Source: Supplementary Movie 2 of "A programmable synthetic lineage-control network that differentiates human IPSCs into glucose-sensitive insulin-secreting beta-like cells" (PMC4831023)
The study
The authors build a synthetic gene network, controlled by the food additive vanillic acid (VA), to set the expression of the pancreatic transcription factors Ngn3, Pdx1 and MafA, and test it in human cells.

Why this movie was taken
It follows the network in living hMSC-TERT cells (human mesenchymal stem cells carrying telomerase), co-transfected with the network plasmids and kept in high VA (400 µM) for 48 h. The text speaks of switching the culture to high VA; the caption does not give the earlier treatment. Three panels, labelled Blue, Red and Yellow, appear to show the same field. Blue and red are two forms of one fluorescent timer protein: newly made protein is blue and matures to red. The timer is made together with an RNA against genomic Pdx1, from a two-way promoter that also drives Ngn3. Yellow is EYFP, reporting the promoter type used for Pdx1 and MafA. Printed clock: about 3 min to 47 h 33 min. Scale bar 500 µm.

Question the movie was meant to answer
In high VA, does the signal in each of the three channels change over two days, and if so when and how?

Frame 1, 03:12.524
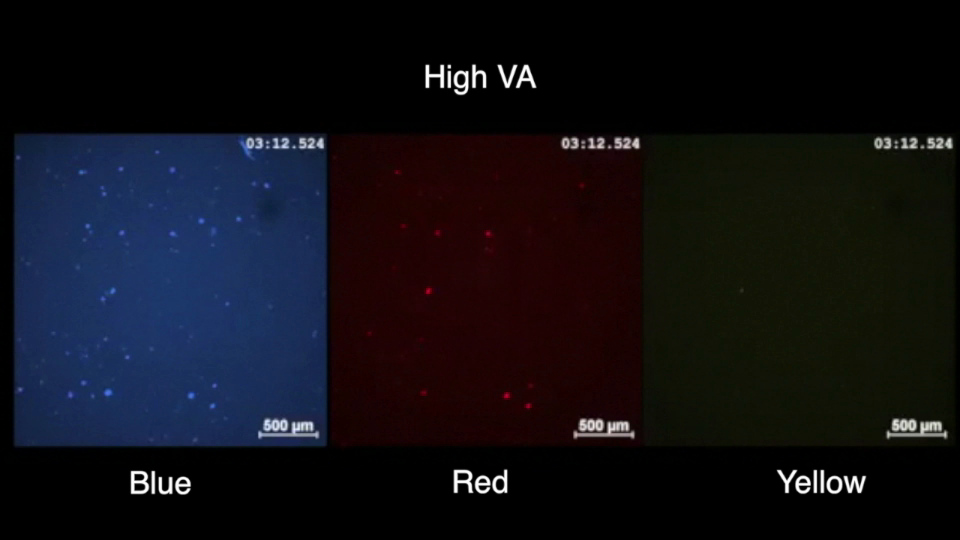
These human mesenchymal stem cells carry a synthetic network meant to translate VA dose into pancreatic transcription-factor choice. As the plasmid list of the paper's other movie gives it, an odorant receptor (MOR9-1) feeds a cAMP-responsive promoter that makes a transactivator, VanA1; a Van-operator promoter then drives Ngn3, the RNA against genomic Pdx1 and the fluorescent timer. VA should therefore both build VanA1 and, at high dose, release it from DNA. EYFP sits on a separate, modified cAMP-responsive promoter, so it probably needs a stronger cAMP signal and no VanA1. The experiment asks whether high VA shuts down the first branch and turns on the second.

The cells have a known past: the spot pattern matches the end of that other movie, which follows the same field for 59 h in medium VA (2 µM). There the Ngn3-type branch climbed steadily and EYFP stayed essentially silent. At about 3 min of high VA the cells still show that state. Several dozen carry blue timer and about a dozen show red, most matching blue cells; red needs maturation, so they made timer before filming began. The unequal brightness probably reflects uneven plasmid uptake. The single faint EYFP spot coincides with a cell bright in blue and red, so it could be slight expression, bleed-through or autofluorescence.

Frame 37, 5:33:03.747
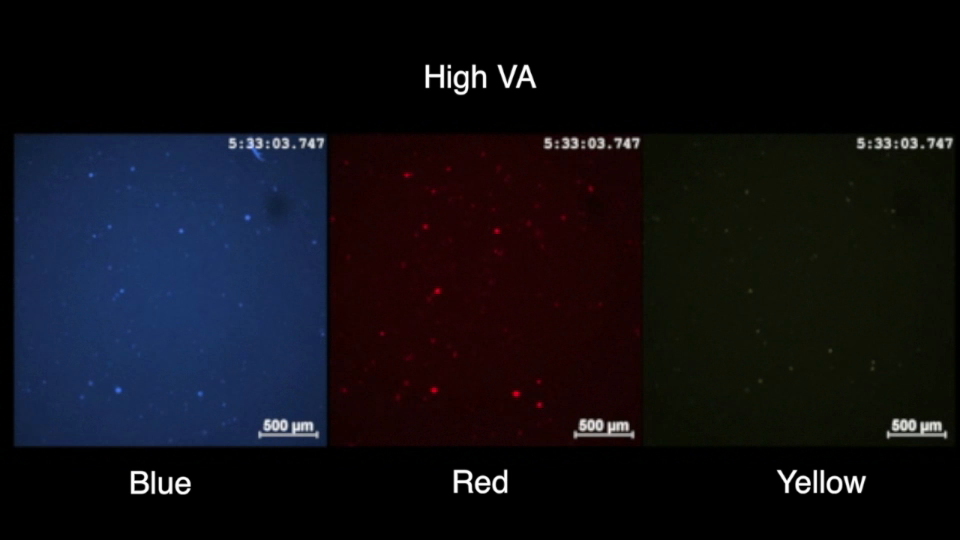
The Ngn3-type branch now makes less new timer while timer made earlier matures. Blue falls steadily rather than in one early step: summed over all cells it is about 15% lower by 1.5 h and nearly halved by 5.5 h, and single cells begin to fade at different times. Red roughly doubles by 2.5 h and keeps rising to about 2.3 times its start, with clear red cells going from about 15 to about 40. This fits a pool converting from blue to red faster than it is refilled. Bleaching alone would not raise red, but violet light can itself convert mCherry-derived timers from blue to red (PMC8952768), so imaging could add to the shift. Against light as the main cause, the same field gained blue for 59 h in medium VA while imaged as often, and a few cells stay bright blue here, so they probably still make timer.

The Pdx1/MafA-type promoter begins to respond later: the first new EYFP cells emerge at about 2.5-3.5 h and number roughly a dozen at 5.5 h, all dim. Most do not coincide with the brightest red cells, which argues against bleed-through. The delay probably includes VA signalling, transcription, translation and EYFP maturation, so promoter activation itself likely started earlier.

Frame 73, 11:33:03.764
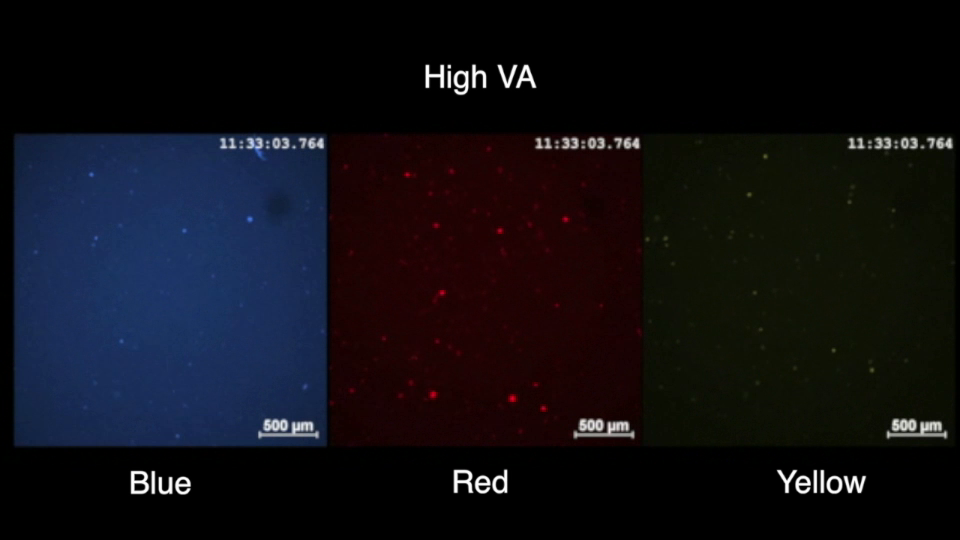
Most early carriers keep winding down the Ngn3-type branch, but other cells only now switch it on. Two of the cells brightest for new timer, low in the field, fade between about 6 and 10.5 h and are nearly blank by 11.5 h, yet keep strong mature timer: they are still present and their blue pool probably matured without being replaced. In contrast, a cell low near the field's edge, blank before, gains blue from about 7 h and brightens throughout with hardly any red yet, as expected of freshly made protein. A second cell near the bottom does the same from about 8 h, and a cell in the lower left that had lost blue by 4-6 h rises again. High VA therefore does not stop this promoter at once in every cell; late starters may still be building up transactivator. The holdout in the upper field stays blue and even brightens slightly while its red more than doubles, so it must still make timer. Red summed over all cells climbs to about 8.5 h, then levels.

EYFP rises steadily through these hours, from about a dozen to about two dozen cells and roughly doubling in total. Most of these cells lack strong red, probably because plasmid uptake and promoter response differ. One mid-field cell carries red and EYFP, but its faint EYFP has been almost constant from the start, so it does not show a switch between branches.

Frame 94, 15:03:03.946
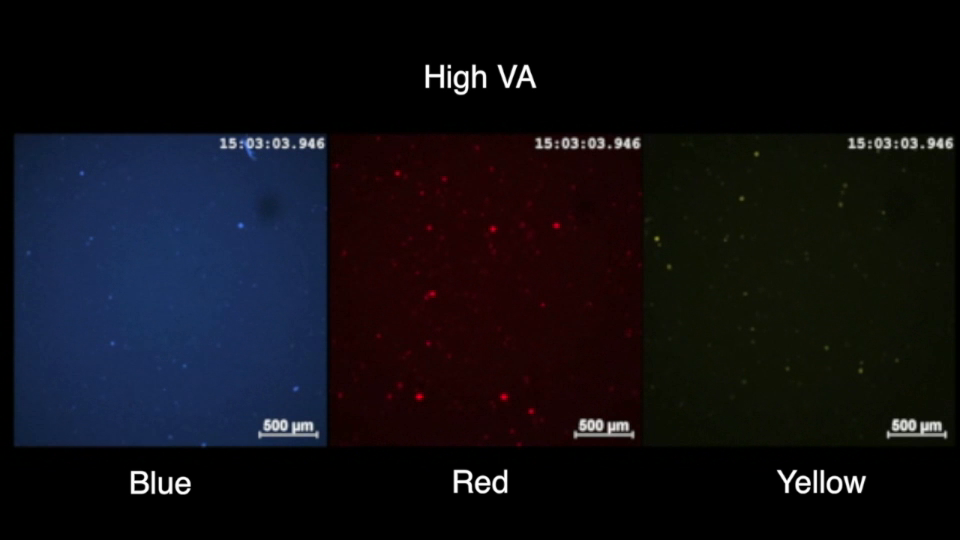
The Ngn3-type branch now shuts down in some cells while it rises in others, so total new timer barely falls over these hours. One cell in the upper middle of the field, already dimming when the interval opens, drops to about a third of its blue by 15 h yet remains among the brightest for mature timer; its remaining blue pool has probably matured without being replaced. Meanwhile the late starter low near the edge keeps gaining blue and its first red appears, hours behind the blue, as a maturing timer should. The second late starter, near the bottom, peaks at about 12.5 h and then declines. The holdout in the upper field is still bright blue. Such different outcomes under shared illumination argue against bleaching as the main cause, and probably reflect different plasmid doses or VA responses. Mature timer overall is level or slightly up.

The Pdx1/MafA-type branch gains unevenly. Two cells near one edge of the field brighten strongly in EYFP without strong timer signal, the outer one faster than the inner, while most others change little. The mid-field cell with both reporters keeps the same faint EYFP.

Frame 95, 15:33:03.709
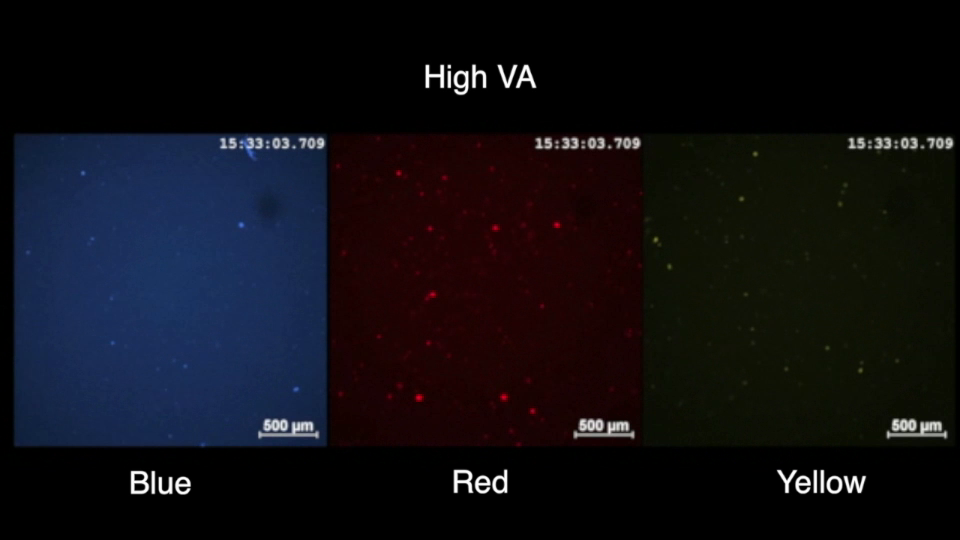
Neither branch changes visibly over this half hour, so the network is now shifting slowly compared with the first hours. The upper-field holdout, the late starter low near the edge and the few other cells with clear blue timer keep about the same brightness. The faintest blue cells look slightly weaker, but no more than a small focus change could produce. In the holdout, blue has stayed high for more than 15 h, while the mCherry-derived fast and medium timers reach half their red in about 4-7 h (PMC8952768); if the timer used here is of that kind, a steady blue pool means continued synthesis from the Ngn3-type promoter rather than slow maturation of an old one.

Mature timer stays level in the same cells, in keeping with a stable protein. The Pdx1/MafA-type promoter shows no new responders: the same scattered cells carry EYFP, and the outer edge cell that had been brightening gains nothing further. Because EYFP probably also lasts for hours, its steady level cannot show whether that promoter is still firing or has slowed.

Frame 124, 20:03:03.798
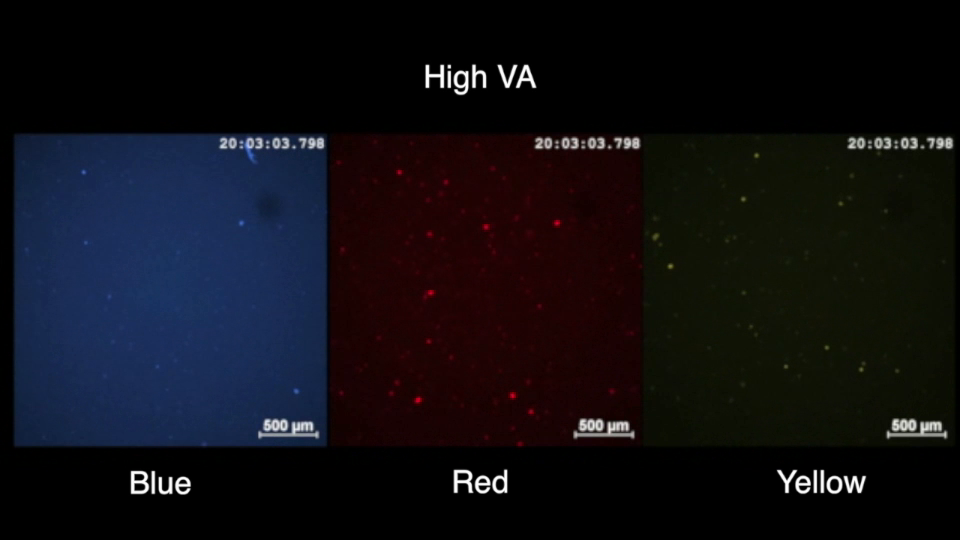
The Ngn3-type branch moves in both directions again. The lower-left cell that had restarted loses most of its blue timer by about 18.5 h but keeps mature timer, and several faint blue cells near the bottom also fade. Their remaining blue protein probably matures or is lost with little replacement. The upper-field holdout looks weaker from about 18.5 h, but still has clear blue. The late starter low near the edge reaches its brightest blue at about 17-19 h and then begins to dim, while its red roughly doubles: a complete burst of synthesis followed by maturation, all of it after high VA was added.

Two bright mature-timer cells that had already lost their blue, in the upper middle and low in the field, each move roughly 70-80 µm while staying bright. This suggests living, migrating cells, so death is unlikely to explain their lost blue.

The Pdx1/MafA-type response still grows a little in total, and rises and falls cell by cell. The outer edge cell now dims somewhat, while its inner neighbour nearly doubles without strong timer signal, and a lower-field cell also brightens. Most other EYFP cells hold steady. The dimming could reflect reduced synthesis, plasmid dilution or a change in cell shape.

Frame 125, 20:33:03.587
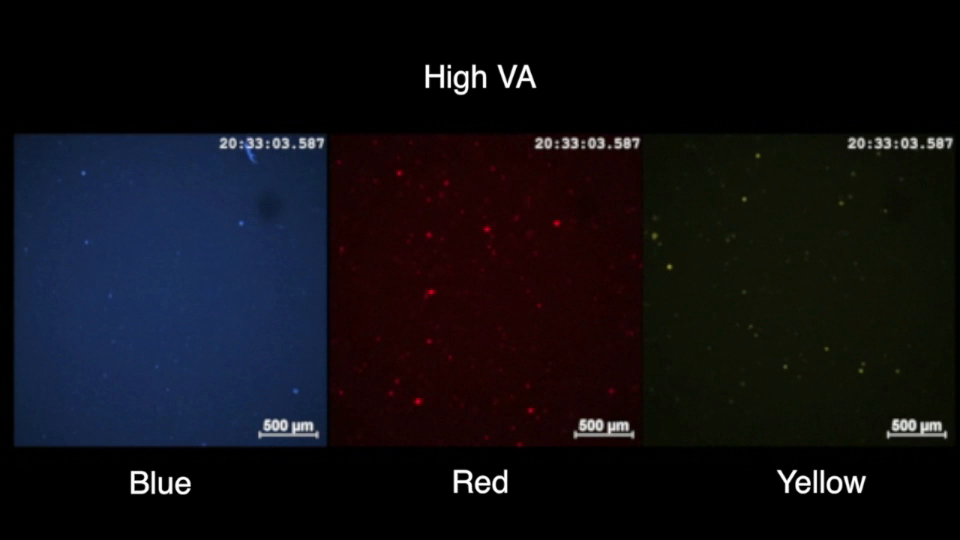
The network itself hardly changes in this half hour, but one carrier cell is lost. A cell low in the field, among the brightest for mature timer at 20 h, loses about 90% of its signal by 20.5 h and leaves only a faint remnant in the same place, while its bright neighbours are little changed. A stable protein fades over hours, so promoter shutdown cannot explain this, and no equally bright cell appears nearby, so a fast move does not explain it either. The remnant fits a cell that died and leaked its protein somewhat better than clean detachment. It is the low cell I described as migrating, so its movement may have been drift of a loosening cell, and it no longer argues against death there.

The upper-field holdout, the late starter near the edge and the few other cells with clear blue timer persist, slightly weaker at most, so shutdown of the Ngn3-type branch remains incomplete. EYFP stays in the same scattered cells, with no clear new responders to suggest further activation of the Pdx1/MafA-type promoter.

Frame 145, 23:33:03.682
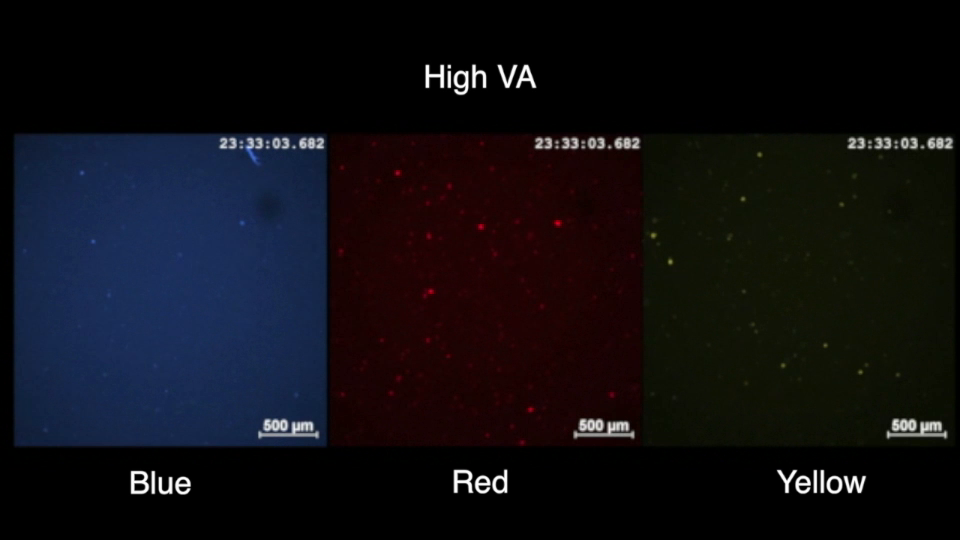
The Ngn3-type branch keeps weakening, now including cells that had resisted shutdown or started late. The upper-field holdout goes on dimming in blue, a decline under way since about 18.5 h, while keeping strong mature timer. The late starter low near the field's edge loses most of its blue as its red levels off, completing its burst. Both probably now replace maturing timer too slowly, though light-driven loss could contribute. Shutdown is still uneven: another cell in the upper half moves roughly 60 µm while staying clearly blue, with only a weak red signal at its position. Low continued synthesis could maintain a young pool there, although autofluorescence is possible.

One of the brightest mature-timer cells, low in the field, is present at 23 h and has lost about 90% of its red by 23.5 h, again leaving a faint remnant in place. This second abrupt loss suggests death with leakage, or partial detachment. The bright upper-middle cell instead shifts about 55 µm further without fading, supporting migration of a living cell.

EYFP persists in much the same cells; the outer edge cell regains brightness, but there are no clear new responders, so the Pdx1/MafA-type response is roughly level.

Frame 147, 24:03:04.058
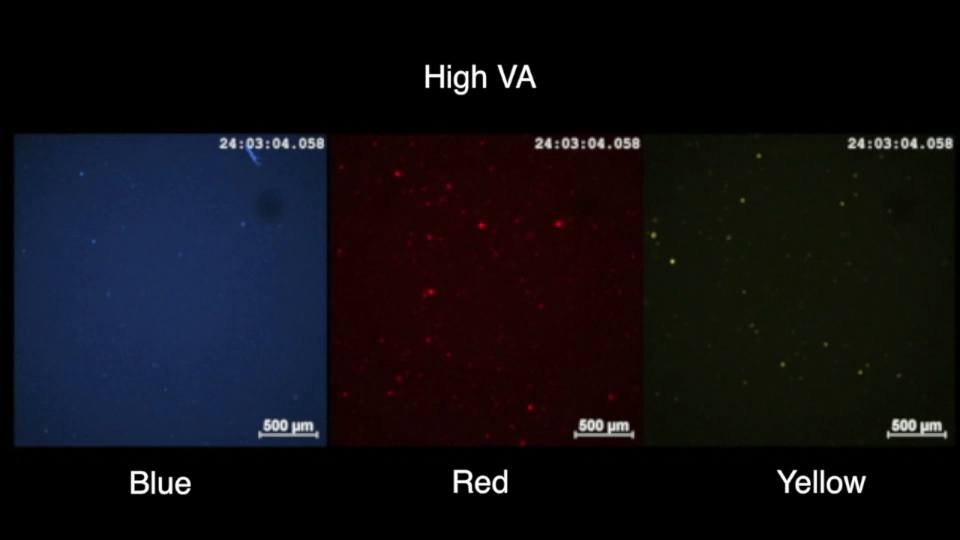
Neither branch changes clearly over this half hour, so one day into the movie the network is in a slow phase, with the Ngn3-type branch low but not off. The upper-field holdout and a few other cells keep detectable blue timer. The holdout is slightly weaker again, continuing a decline of several hours, so any remaining synthesis there is probably falling short of maturation and loss, although a half-hour interval alone cannot measure that.

Mature timer stays close to level in the brightest cells, and no further bright cell disappears, so the two earlier losses look like isolated events rather than the start of general cell death. EYFP remains in the same scattered cells. The inner of the two bright cells near the field's edge is about a quarter brighter, so its promoter is probably still firing, but there are no new responders, so the Pdx1/MafA-type response is holding rather than spreading.

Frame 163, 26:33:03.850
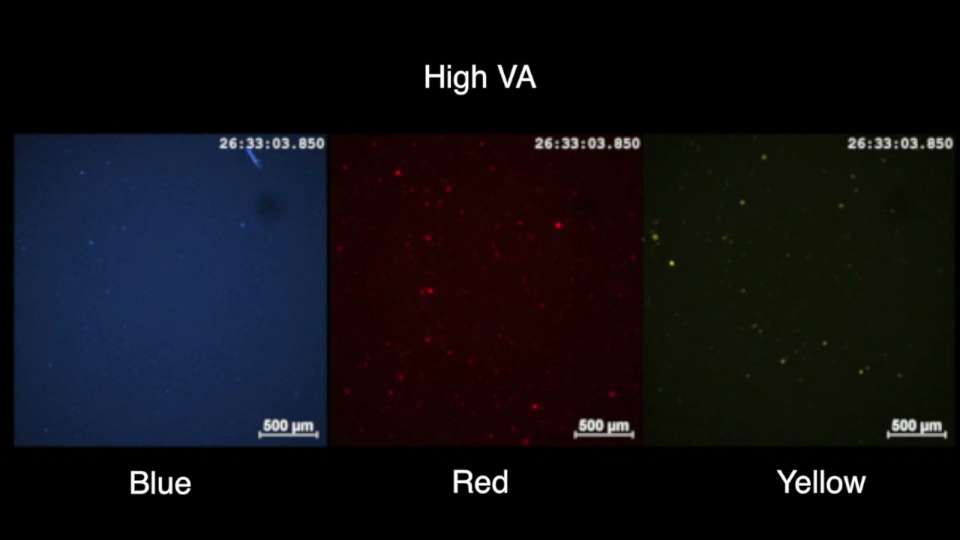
A bright carrier cell is lost again, while the Ngn3-type branch fades a little further. The bright mature-timer cell in the upper middle, which I described as migrating, is still bright at about 25 h but has vanished by 25.5 h, this time without a clear remnant. A stable protein would not fade that fast, so the cell probably detached or died and leaked its protein. Its earlier movement may have been loosening, and with three such losses my suggestion of isolated events looks less secure.

Two fainter blue cells in the middle of the field become nearly undetectable by about 26 h, as expected if maturing timer is not being replaced. The upper-field holdout keeps weak blue alongside strong red, and the moving cell without strong red stays clearly blue, so shutdown remains incomplete.

EYFP gains no clear new responders. The inner edge cell brightens slightly further to about 25.5 h and then holds, its outer neighbour stays about level, and an EYFP cell near the top shifts gradually by about 50 µm without disappearing, probably by migration. The Pdx1/MafA-type response is therefore maintained rather than spreading.

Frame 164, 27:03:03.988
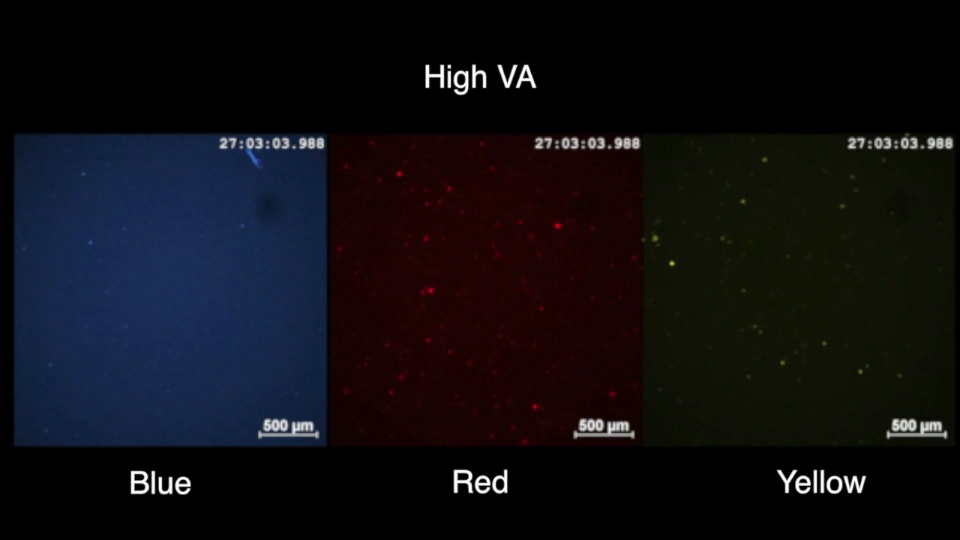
The network barely changes over this half hour. The upper-field holdout looks slightly weaker in blue while its mature timer stays strong, which continues the decline that began around 18.5 h. Its Ngn3-type promoter is probably making too little new timer to replace what matures, although the step is small enough that focus could contribute. The moving cell without strong red stays the clearest blue cell under the same illumination. It carries a weak red signal that has travelled with it for many hours, so low continued synthesis is possible; but so little red for so steady a blue is odd for a maturing timer, and autofluorescence remains an alternative.

The brightest mature-timer cells all persist at nearly the same level, so no further abrupt loss follows the one near 25.5 h. EYFP stays in the same scattered cells, including the bright inner edge cell, with no clear new responders. The Pdx1/MafA-type response is holding, though stable EYFP could hide a slowing promoter.

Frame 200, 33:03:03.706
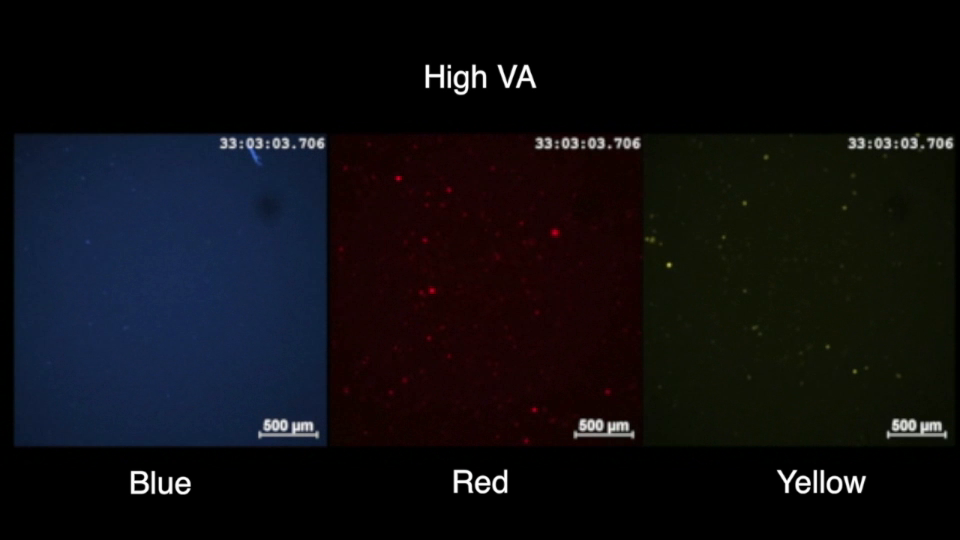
The Ngn3-type branch comes close to silence in cells that had held out longest. The upper-field holdout and a second blue cell with a strong red match lose blue steadily and are barely detectable by 31-33 h, yet both stay bright for mature timer. These cells are still present, so the remaining new timer has probably matured without being replaced; bleaching may add to the loss. Late bursts are now few and weak: a lower-left cell brightens in blue to about 29 h and fades by 32 h, and one EYFP cell below the middle gains faint blue from about 29 h. The cell without strong red remains the clearest blue cell to about 32 h, then looks weaker, too briefly to call shutdown.

Many fainter mature-timer cells dim while the brightest persist, as expected if old protein is slowly degraded or diluted with little resupply, although a slightly darker background may contribute.

The Pdx1/MafA-type response passes its peak, with total EYFP highest around 27-28 h and then slipping. Most EYFP cells persist, including the bright inner edge cell, but its outer neighbour dims. One lower-field cell fades from about 28.5 h to near invisibility by 32 h while its outline turns ragged, so a shape change or death could contribute. No clear new responders appear, so lost Ngn3-type output is not matched by rising EYFP.

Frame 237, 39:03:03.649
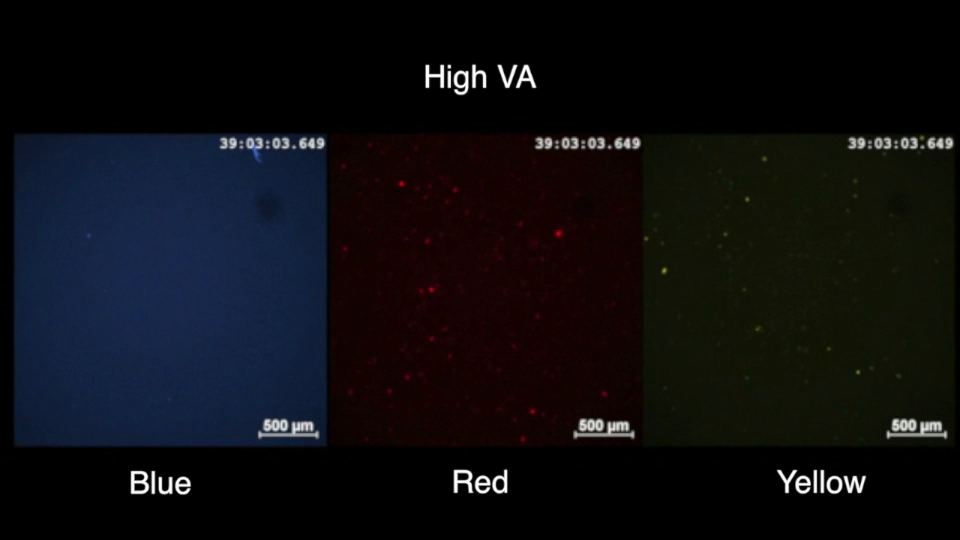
The Ngn3-type branch is now almost silent across the field, while its old product lingers. The last faint blue cells below the middle of the field fade by about 38-39 h; one of them also carries EYFP and weak red, so both branches can be used in one cell. The moving cell without strong red is left as the only clear blue one, so its weakening near 33 h was not a shutdown. Its weak red neither grows nor fades much, which would suit low, steady synthesis, although autofluorescence is not excluded.

Mature timer persists in the brightest cells, some slightly dimmer, and many weak ones sink further, probably through slow turnover or dilution without resupply, with bleaching as a possible contributor. No abrupt loss of a bright cell occurs.

The Pdx1/MafA-type response also declines. The inner edge cell moves roughly 60 µm and dims, and an upper-field EYFP cell falls after about 36 h to roughly a quarter of its signal by 39 h. With no clear new responders, EYFP is probably being lost faster than it is replaced, perhaps as transfected plasmid is diluted or silenced.

